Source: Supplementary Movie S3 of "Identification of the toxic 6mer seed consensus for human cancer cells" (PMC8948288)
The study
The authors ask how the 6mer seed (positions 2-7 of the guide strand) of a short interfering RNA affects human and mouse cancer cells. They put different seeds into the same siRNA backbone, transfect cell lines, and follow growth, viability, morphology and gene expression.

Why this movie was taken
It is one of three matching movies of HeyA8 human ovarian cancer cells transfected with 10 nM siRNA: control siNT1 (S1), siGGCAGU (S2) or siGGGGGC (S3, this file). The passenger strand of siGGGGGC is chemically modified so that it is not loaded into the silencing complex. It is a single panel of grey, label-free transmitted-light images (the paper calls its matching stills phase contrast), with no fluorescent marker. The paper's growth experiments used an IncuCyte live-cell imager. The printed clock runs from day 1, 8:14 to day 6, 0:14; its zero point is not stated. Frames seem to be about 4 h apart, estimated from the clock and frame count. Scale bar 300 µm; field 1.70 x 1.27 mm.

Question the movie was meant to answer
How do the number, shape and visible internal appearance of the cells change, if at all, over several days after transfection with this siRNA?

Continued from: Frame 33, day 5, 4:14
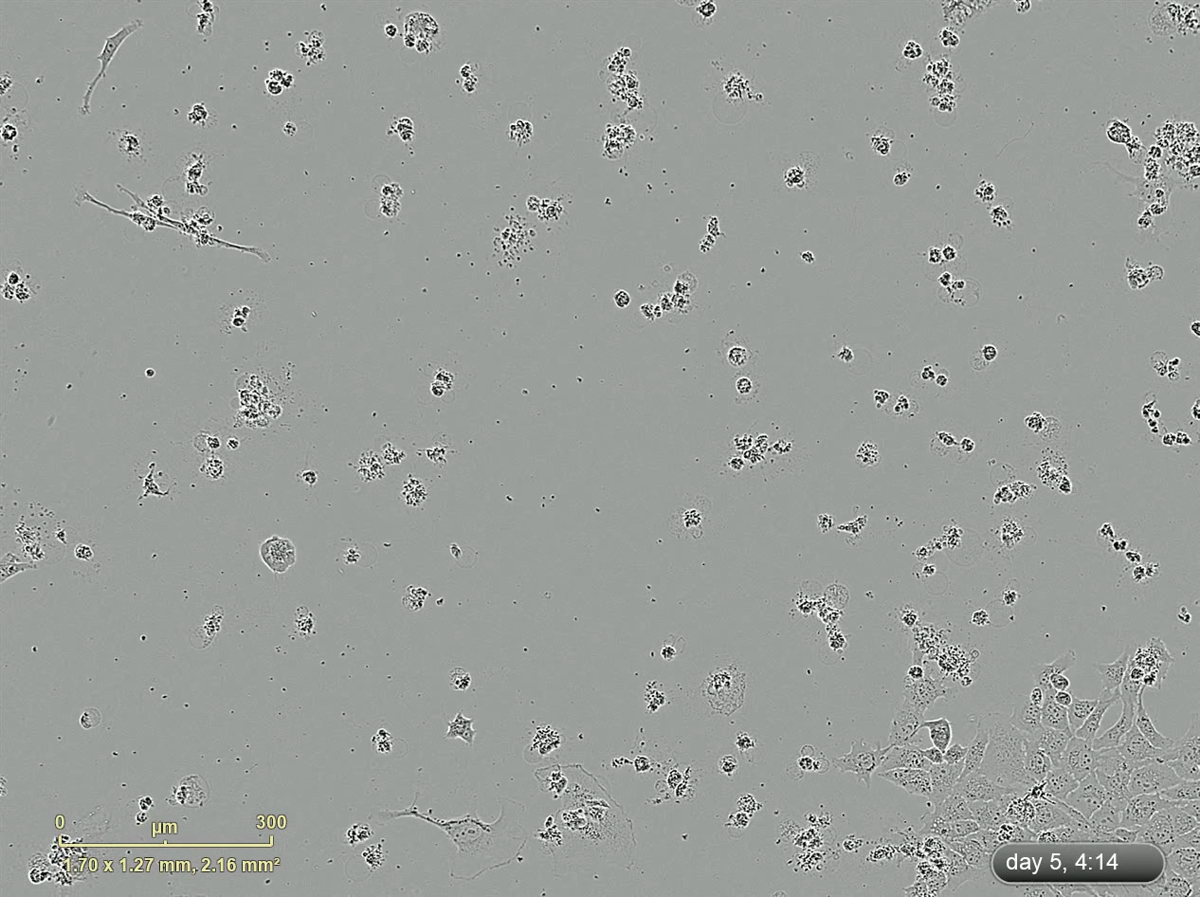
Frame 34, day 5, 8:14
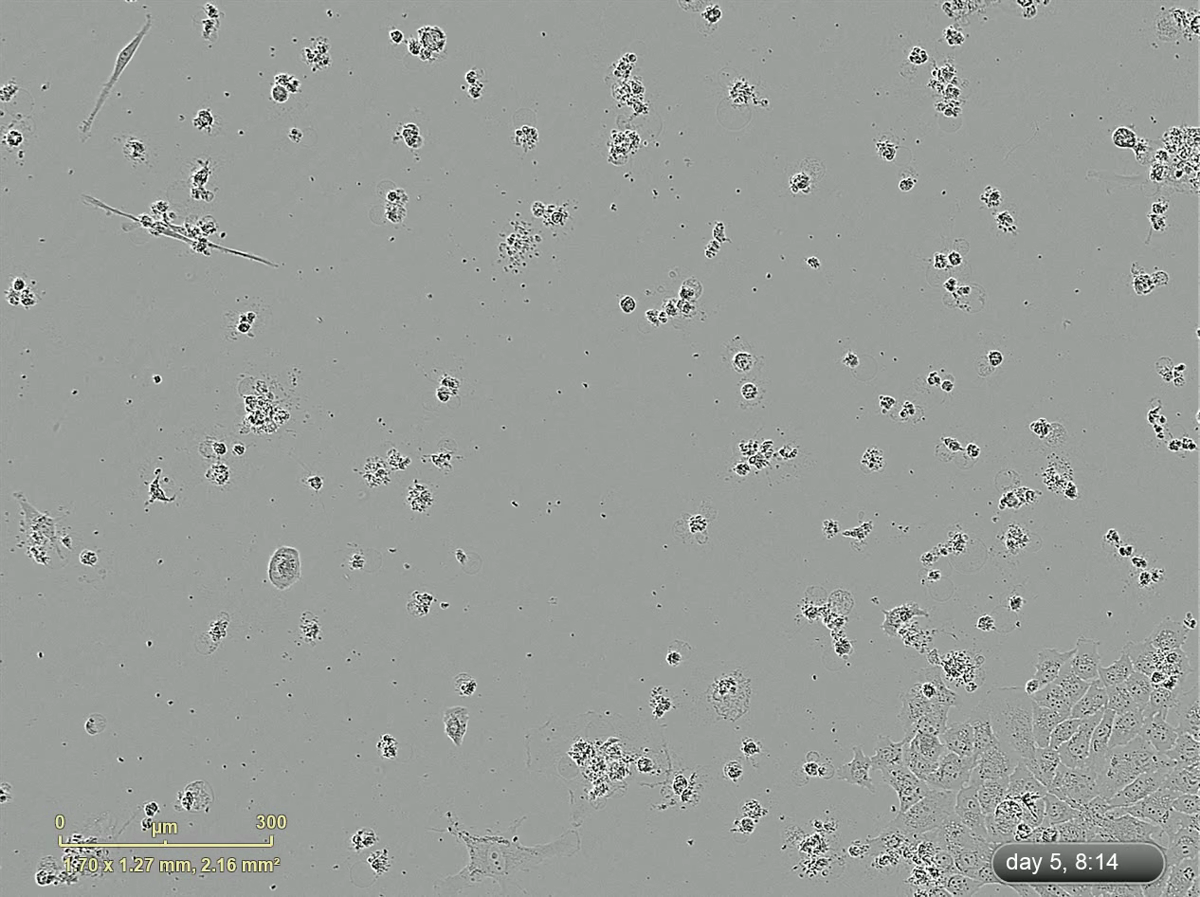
The surviving colony is advancing as well as filling in: cells and debris now cover about two-thirds of its corner, up from 57% 4 h ago, and internal gaps have narrowed. Several contracted, high-contrast cells have given way to flat ones, fitting re-spreading, perhaps after mitosis, though no division is resolved. A flat cell now sits beside debris just ahead of the sheet, probably a migrant.

Living cells are also rearranging the remains. Under a very thin, flat cell near the colony, scattered corpse clusters have moved together by some 70 µm, while most isolated corpses barely moved. The debris probably sticks to that cell and is carried by its crawling or rearward actin flow; internalisation is unproven. Another thin cell extends a lamella from beneath the large debris mass.

Outside the colony, the disc has become a flatter oval with a clearer nuclear region, and a small star-shaped cell has broadened. The edge spindle has lengthened. The long-armed cell lies alongside a second cell among the corpses; one side branch there has gone and the long arms have straightened, suggesting tension between distant adhesions. Losses are not over: a cell that had spread against a corpse cluster has contracted into a dense, coarsely granular body.

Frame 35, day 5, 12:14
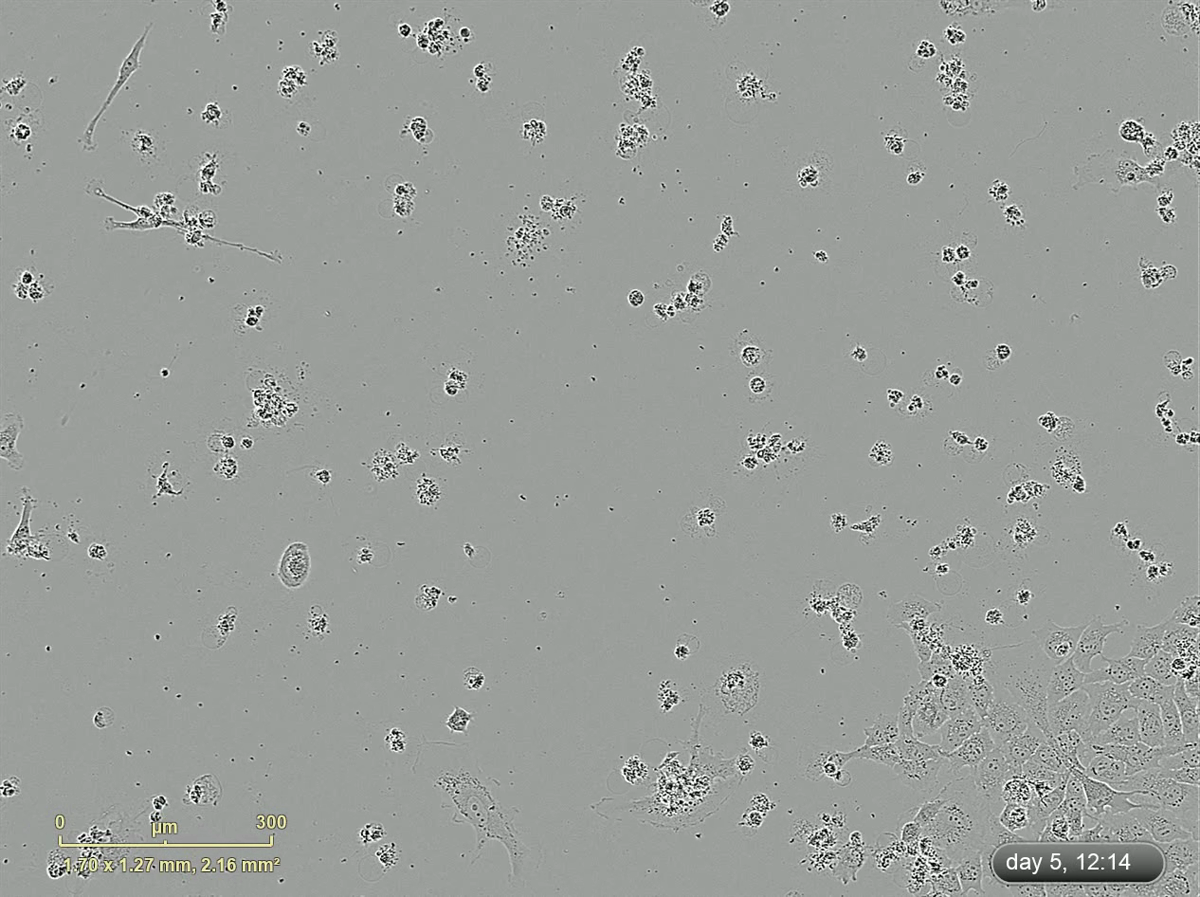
The survivors are migrating as well as probably multiplying: gaps have opened on one side of the colony while other cells push out among the corpses. One edge cell now reaches a corpse ahead of the sheet, tethered to its neighbours by a narrow bridge. Two rounded, granular cells sit where one was clear inside the sheet. Division is possible, but so is rounding of a neighbour or piled debris.

Death has not stopped outside the colony. The contracted, granular cell beside a corpse cluster has broken up and scattered fragments around it; it is probably the edge cell that flattened out of a rounded state on day 3, so that recovery only delayed death. A smooth round cell attached to another old corpse has also become granular and irregular.

Near the colony, the thin debris-carrying cell and most of its load have shifted roughly 100 µm, leaving at least one clump behind. This strengthens the case for transport by crawling, without proving uptake. Another thin cell has spread out from beneath the large debris mass, and a broad flat cell has moved some 80 µm.

The long-armed cell seems to fork at one end because the second cell among its corpses has spread out there. The small star-shaped cell has contracted into a spiky body. The disc remains intact and undivided.

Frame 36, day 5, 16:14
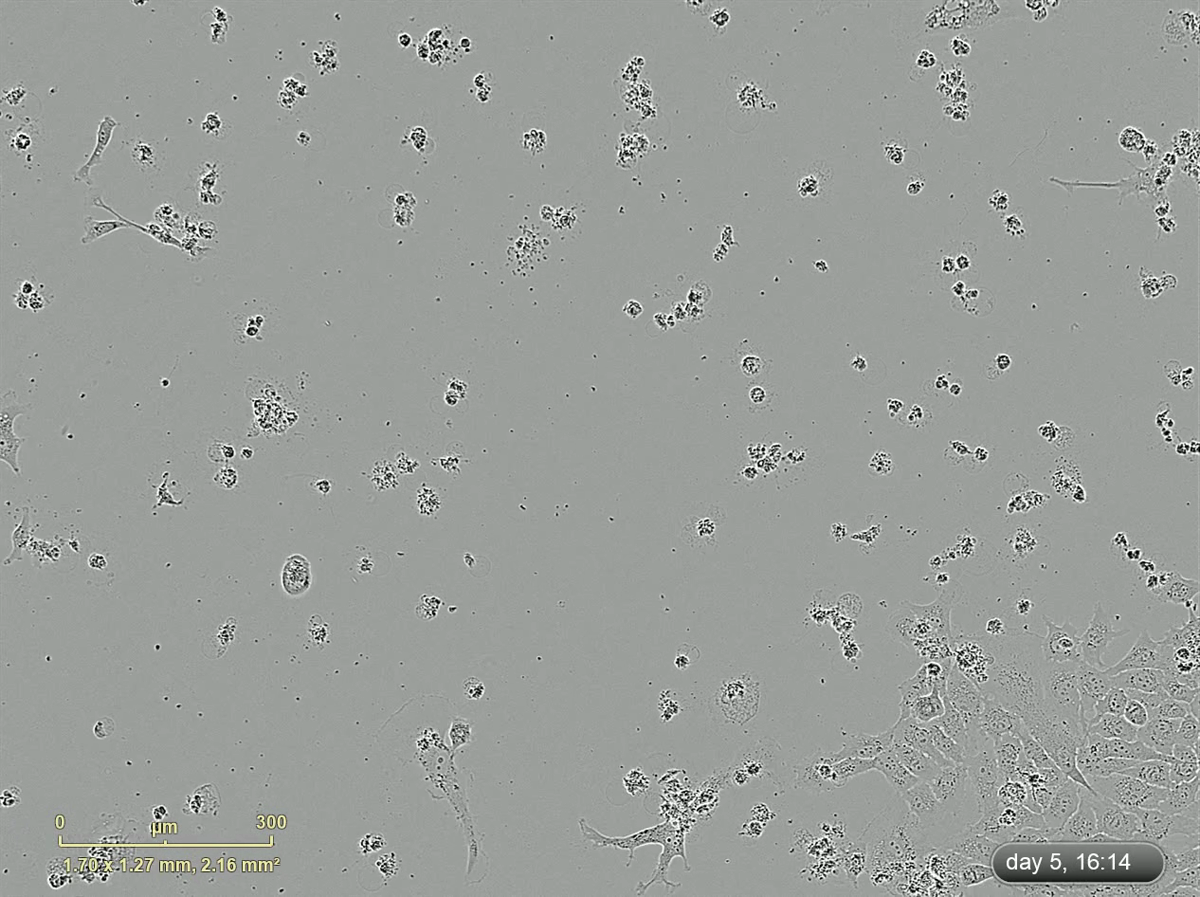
The colony is packing more tightly and advancing, and probably still dividing. Gaps on its open side have narrowed, leading cells have spread lamellae among corpses, and flat cells have filled out the narrow bridge to the corpse-bearing edge cell. Inside the sheet, one smooth oval cell now has dense material across its middle, suggesting mitosis; another cell has contracted but keeps a tail, so mitosis is less clear there. The earlier pair of round, granular bodies has not flattened, making fresh daughters less likely than debris or dying cells.

Outside, several survivors have shifted from broad sheets to narrow arms. The debris-carrying cell has drawn its thin lamella into thick branches while its load bunches together, the broad flat cell has elongated, and the one beneath the large debris mass has a long process. Contraction against remaining adhesions could explain this. The long-armed cell has lost its far arm, while the disc persists undivided.

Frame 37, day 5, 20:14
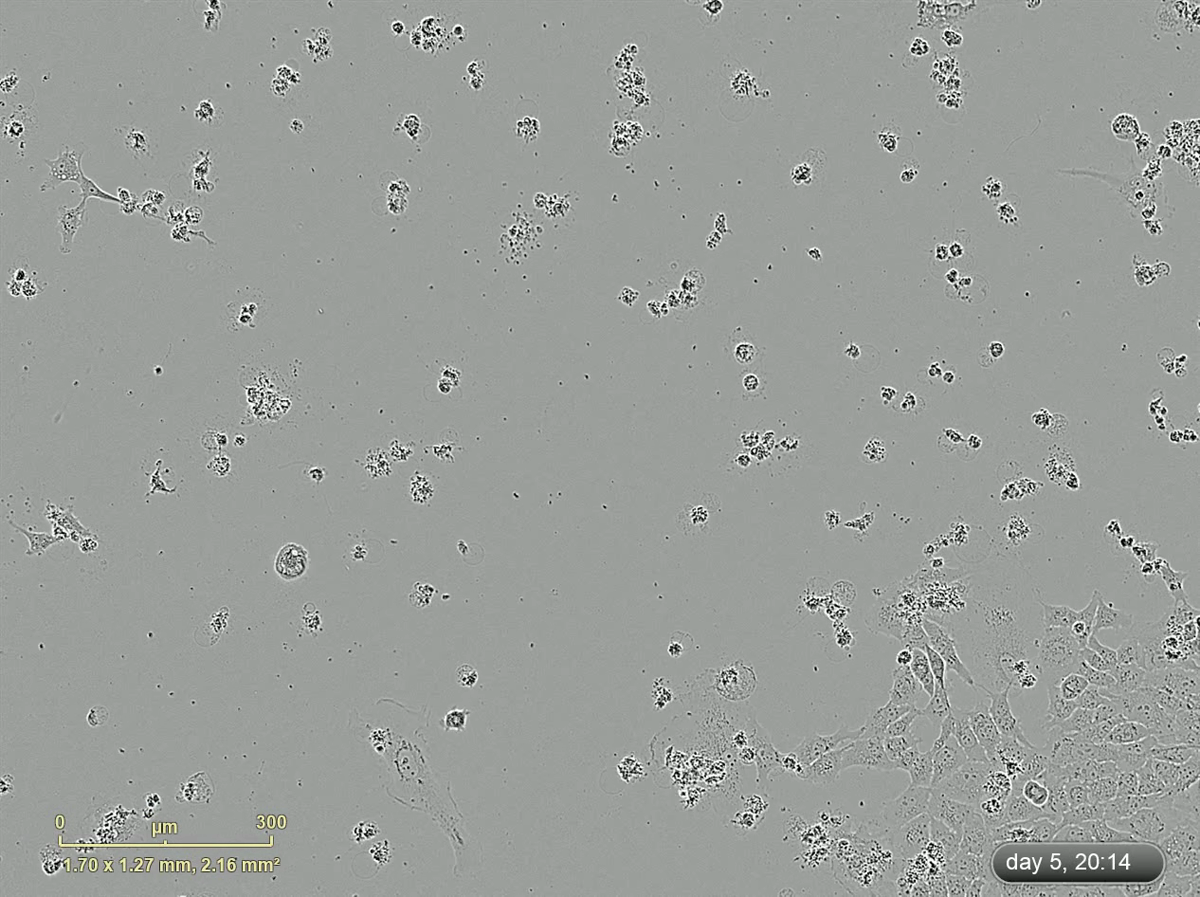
Division continues in the colony. Deep in the sheet, a smooth rounded cell is pinched into two lobes, each with dense contents, which fits cytokinesis, as in the furrowed corner cell on day 3. The oval cell that held dense material across its middle has given way to flat cells, and another cell nearby now has a similar bar, probably a metaphase plate. On the colony's outer side, the contracted, tailed cell is gone and two lens-shaped cells lie side by side; they could be its daughters, but it showed no clear sign of mitosis, so neighbours moving in are as likely. Some survivors can therefore complete a cell cycle, although their siRNA dose remains unknown.

The sheet has not simply tightened: gaps have opened between its cells, while a very thin, granular cell spreads into the space near its leading edge. Corpse clumps there have gathered together, again suggesting transport by living cells.

The debris-carrying cell has turned its thick branches back into a broad lamella almost reaching the colony, so its contraction was temporary. Farther away, a flat cell has parted from the compact body at its end, and a spindle has broadened into a star. The disc is rounder, with bright, vacuole-like inclusions, and still undivided.

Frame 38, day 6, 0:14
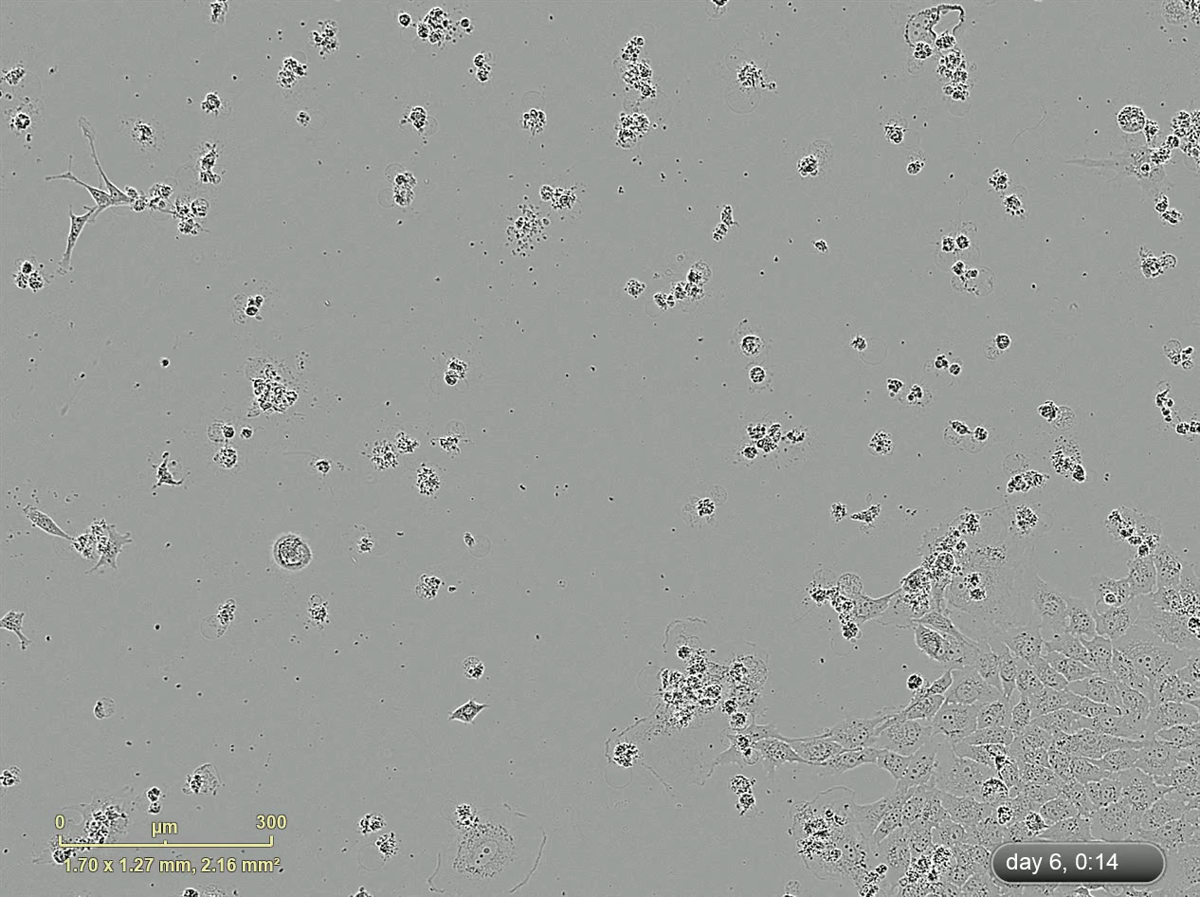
The survivors end the movie growing and migrating, while the vulnerable population is largely reduced to corpses. The pinched, two-lobed cell has given way to flat cells, fitting completed cytokinesis and re-spreading, although I cannot trace the daughters individually. The sheet has closed many of its gaps, and a very thin edge cell has broadened around corpses. Another edge cell now reaches the next corpse cluster.

Outside, the debris-carrying cell has shifted its main load by about 90 µm and drawn part of its lamella into thin processes. A broad, flat cell has apparently crawled some 160 µm with a corpse at its edge. Both support transport by adhesion, not proven engulfment. A compact, spiky cell has flattened into a diamond, so contraction can still reverse, while the vacuolated disc remains undivided.

This outcome fits heavy killing followed by outgrowth of lightly dosed or tolerant cells. The siNT1 movie, densely packed by this time, makes general transfection toxicity an unlikely cause. The siGGCAGU movie also ends sparse, with corpses and scattered survivors but no comparable growing sheet, so regrowth in one field should not be read as a property of the GGGGGC seed.

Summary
Transfected HeyA8 cells should load the guide strand into Argonaute, which can repress many mRNAs carrying seed matches; neither step is visible here. At day 1, 8:14, scattered cells were mostly attached and spread, but occupied less than half the area of siNT1 cells at that time. Over the next day they died out of step, many going from flat to knobbly clusters within 4 h, as in apoptotic contraction and blebbing. By day 2, 12:14, corpses dominated, and some grew pale balloons, probably secondary necrosis. Rounding was a branch point: some cells fragmented without visible daughters, while others re-spread.

By day 3, 16:14, a few motile survivors remained among the corpses. Near one corner, cells formed a sheet by day 4, 8:14, loosened it by 12:14, then expanded it to several dozen cells by day 5, 4:14. Furrowed cells at day 3, 20:14 and day 5, 20:14 support division; immigration probably contributed too. Isolated cells still died as late as day 5, 12:14, including one that had probably recovered from rounding earlier. By day 6, 0:14, the sheet was larger and advancing through debris, while the rest of the field held mostly corpses and a few survivors.

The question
The movie shows clear change. Attached cells fell sharply in number between day 1, 8:14 and day 2, 12:14, remained few at day 3, 16:14, then rose locally by day 5, 4:14 and day 6, 0:14. Shapes went from polygons and spindles to rounded or fragmented bodies, while survivors became polygonal sheet cells, long-armed cells or very broad, thin cells. Internally, many cells were granular at the start, but so were siNT1 cells; large vacuoles appeared in a few, from day 1 and most clearly at day 3, 16:14. In the matching movies, siNT1 cells spread over nearly the whole field by early day 3 and ended densely packed, while siGGCAGU cells stayed sparse and died more gradually, with no comparable sheet. The killing therefore follows the siRNA rather than transfection itself, although one field per siRNA cannot prove that the seed is the cause. Apoptosis is also inferred from shape alone.

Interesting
First, regrowth is concentrated in one corner. This could be a clone that received little siRNA, diluted it or tolerates the seed, or simply immigrants. I am confident of the regrowth, not its cause. Barcoding with labelled siRNA, then retransfecting the isolated colony, would separate these.

Second, very thin, broad survivors gather corpses: one bore corpse fragments from day 2, 12:14, and others moved loads by up to about 100 µm in 4 h (day 5, 4:14 to day 6, 0:14). Transport is well supported; engulfment is not. A pH-sensitive corpse label with a membrane marker would test uptake, and DNA staining would show whether these large cells are polyploid.

Third, vacuolation did not have one outcome. A day 1 cell emptied its vacuoles within 4 h, and it or its neighbour then died; a large sphere and a tapered cell, vacuolated by day 3, 16:14, both collapsed; an isolated disc gained inclusions late and remained undivided at the end. This could mean endosomal swelling, macropinocytosis or arrest; confidence is low, with so few cells. At least one siGGCAGU cell also had bright vacuoles, so they are not unique to this seed. Dextran uptake, LAMP1 and cell-cycle reporters, beside siNT1, could distinguish them.

